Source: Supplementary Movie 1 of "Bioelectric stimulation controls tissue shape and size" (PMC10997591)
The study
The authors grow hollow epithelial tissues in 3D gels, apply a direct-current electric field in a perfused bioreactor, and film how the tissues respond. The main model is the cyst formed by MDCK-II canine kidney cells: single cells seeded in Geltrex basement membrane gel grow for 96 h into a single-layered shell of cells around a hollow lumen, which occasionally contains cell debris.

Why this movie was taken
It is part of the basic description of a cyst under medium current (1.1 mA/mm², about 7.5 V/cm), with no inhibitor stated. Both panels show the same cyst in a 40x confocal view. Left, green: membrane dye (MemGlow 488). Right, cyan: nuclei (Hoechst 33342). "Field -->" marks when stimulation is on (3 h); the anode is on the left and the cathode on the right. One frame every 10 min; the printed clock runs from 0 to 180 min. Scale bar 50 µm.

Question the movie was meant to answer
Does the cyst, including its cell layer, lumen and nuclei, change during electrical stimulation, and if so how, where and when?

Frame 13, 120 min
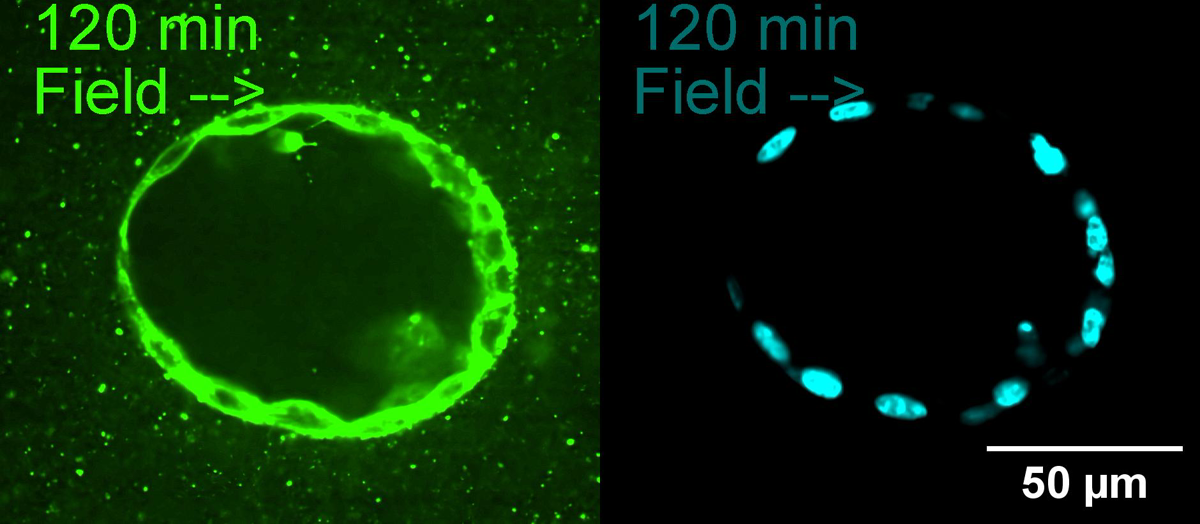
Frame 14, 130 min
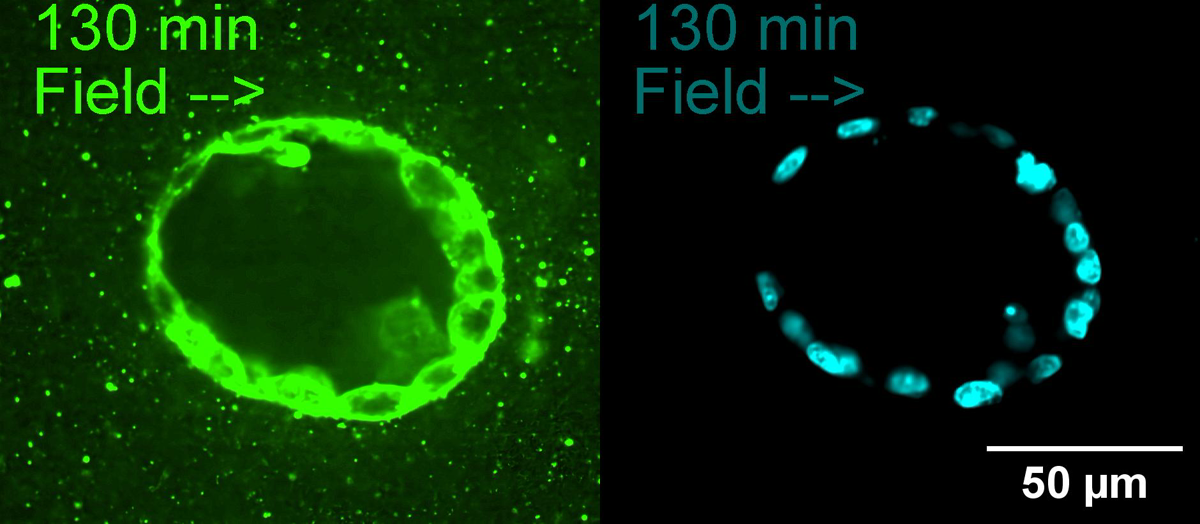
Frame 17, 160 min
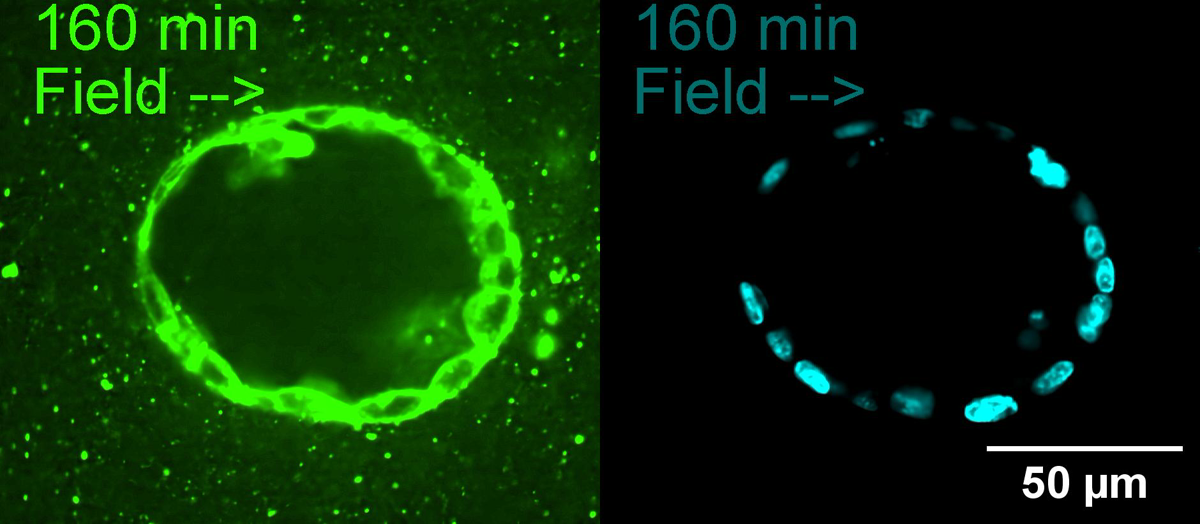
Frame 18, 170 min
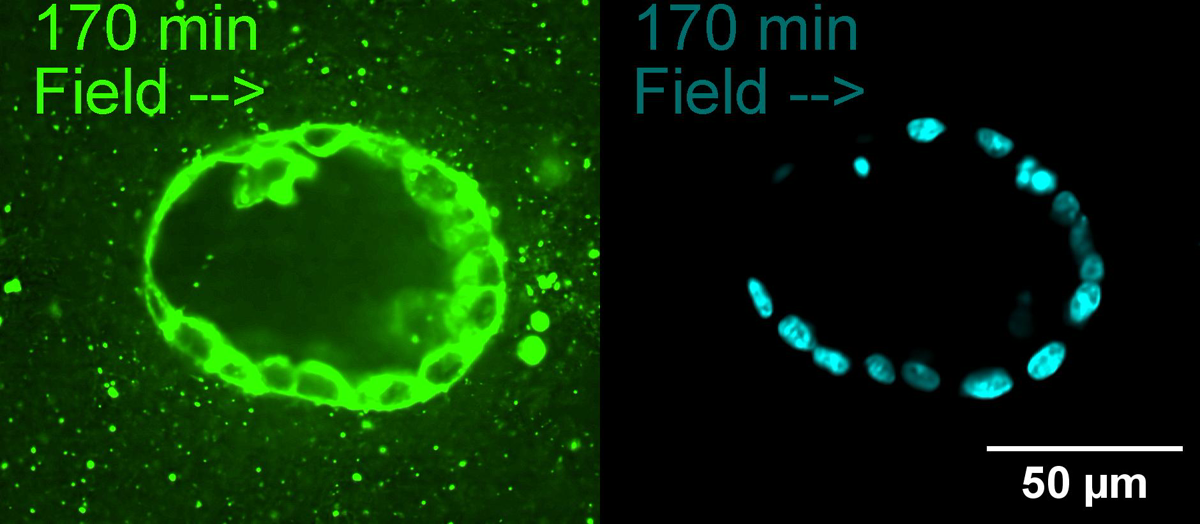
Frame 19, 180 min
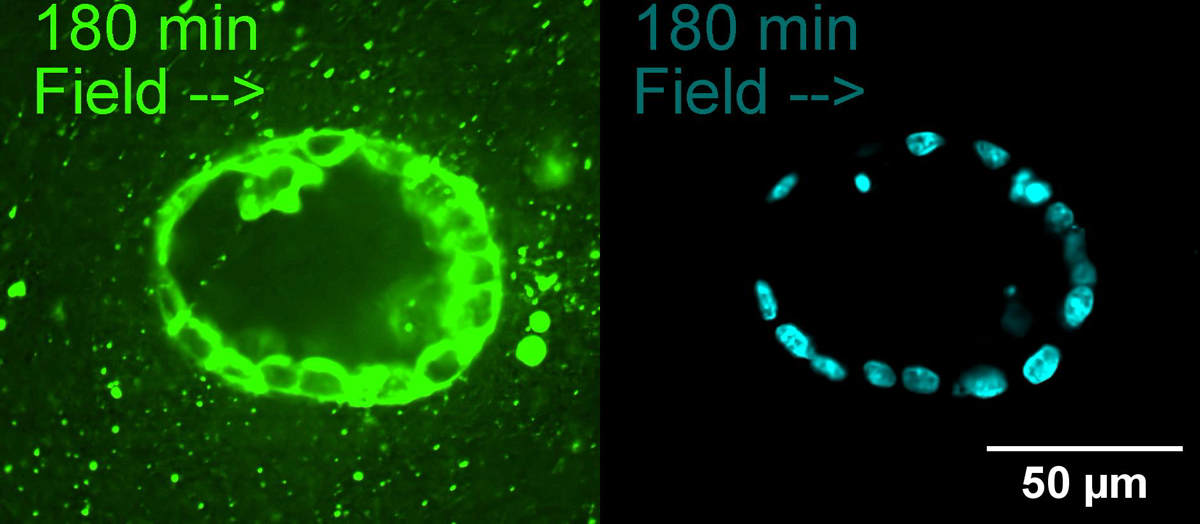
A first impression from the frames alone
Slow filling, abrupt release, partial refilling and a second release with the current still on. Frames: outer width plateaus near 100-102 um, falls to about 92 um within one interval (frames 13 to 14), climbs to about 99 um by frame 17, then falls again to about 93 and 89 um. Cells regain height at each fall, which a focus shift would not easily produce. Inference: fluid influx continues against a seal that opens under tension and partly repairs. The second release starts at a smaller size and is not followed by regrowth within 10 min, suggesting a weakened site or reduced influx. Leak site and fluid movement are not visible. The authors describe rupture in another cyst, so the repeated cycle is newer here than the collapse itself.

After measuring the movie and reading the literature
Electrically inflated cyst deflates, refills, deflates again
With the current labelled on, one hollow ball of kidney cells stopped swelling, shrank within ten minutes, swelled again more slowly and then shrank again, although how the fluid got out cannot be seen.

What cannot be tested comes first: the movie has one optical plane, one cyst, 10 min frames, no luminal tracer, no junction marker and no current record. A leak is inferred, not seen.

What is seen: the cyst swells to 7162 um2 at 120 min, loses 18% of its outline area in one interval, regains 14% by 160 min, then loses 14% and more. An earlier dip at 110 min, called a plateau by the first reader, recovers in 10 min. Estimated lumen volume runs 254, 132, 188, 107, 79 pL over the main events. The nuclei follow the same sequence.

The first reader argued that thicker cells exclude a focus change. They do not, since an off-centre cut also thickens the wall. I tested focus with specks in the gel. Their motion agrees in direction with the outline in 15 of 15 intervals, and the authors report negligible deformation in gels without cysts. So the cyst does shrink and swell. The amounts are less secure: speck motion does not scale with growth during inflation (r=0.00), first-fall recoil weakens in the best-matched windows, vertical recoil is unclear at the second fall, estimated wall volume rises at the first fall, and outside debris appears then. Some plane shift is mixed in.

The likeliest cause, about 65%, is that fluid keeps entering while the barrier fails under stretch and partly reseals. Loss is fast, and the authors report bursting and self-repair. Contraction, plane shift and loss of current remain. Sudden drops after field off weaken my case against the last. A progressive weakening is not supported: there are only two large falls, and the refill after the dip was as fast as the first inflation.

Of five other movies opened, one shows a single collapse with partial refilling (Movie 5) and none a second collapse. Several are short or drug-treated, so their silence says little.

The source paper reports rupture and repair, mainly at higher current, but I found no repeated collapse and none in this cyst. Fig. 1b stops at its peak; Supplementary Fig. 14 appears to show it only inflated; Supplementary Fig. 3 traces are too crowded; the model in Fig. 3 shows no collapse.

The nearest opened paper, PMC7903752, describes repeated inflation, collapse and re-expansion in pancreas organoids with the same proposed cause. What remains is one electrically driven kidney cyst doing this within an hour: a new case of a known kind, and a caution about a figure that ends at the peak.

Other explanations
1. Plane shift as the main cause (about 12%). For: debris at frame 14, wall volume not conserved, streaked frames 12 and 16, weak first-fall recoil in well-matched windows. Against: directional gel motion in 15 of 15 intervals, strong opposed motion at 17->18, nuclear ring. A partial contribution is likely.
2. Active contraction driving fluid through junctions (about 13%). For: wall thickens. Against: nothing direct; thickening also follows from lost volume. Not separable here.
3. Loss of current or reabsorption (about 6%). For: current is not recorded in the movie. Against: Movie 3 shrinks only slowly after field off; but Supplementary Fig. 5 shows that some cysts drop suddenly after field off, so this is weaker than first argued.
4. Opening at a cell cluster or extrusion site (about 4% as sole cause). For: an upper-left cluster bulges into the lumen, growing over frames 14-19. Against: it may be a result of shrinkage.

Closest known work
PMC7903752 (opened), nearest: pancreas organoids inflate, suddenly collapse and re-expand, some four to six times; modelled as osmotic influx, shell rupture and outflow. Same cycle and proposed cause. Left as new: the same pattern in one MDCK cyst under an electric field, within an hour.
PMC10997591 (source, opened): rupture, self-repair and a size cap in the same system; left as new: a second large fall in one cyst, at medium current.
PMC8664257 and PMC11925399 (not opened, abstracts): inflation-deflation and recurrent rupture in Hydra. PMC6773445 (not opened, abstract): pressure limits influx in the zebrafish ear.

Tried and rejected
Speck motion as a measure of amount: rejected, r=0.00 among inflating intervals. Constant wall volume as support for fluid loss: withdrawn, holds only at 17->18. Nuclear angular matching as a plane test: uninformative, 0.58 at 17->18 and also at 15->16. Visible hole: none in plane. Lumen threshold 130 failed in frames 12-13, so 110 is reported and 90 agrees in direction. First Movie 5 segmentation merged with a neighbour; widths used, still clipped at upper left. Movie 2 membrane outline failed; nuclear hull used. Movie 6 hull has a segmentation jump at frame 11; judged by eye.

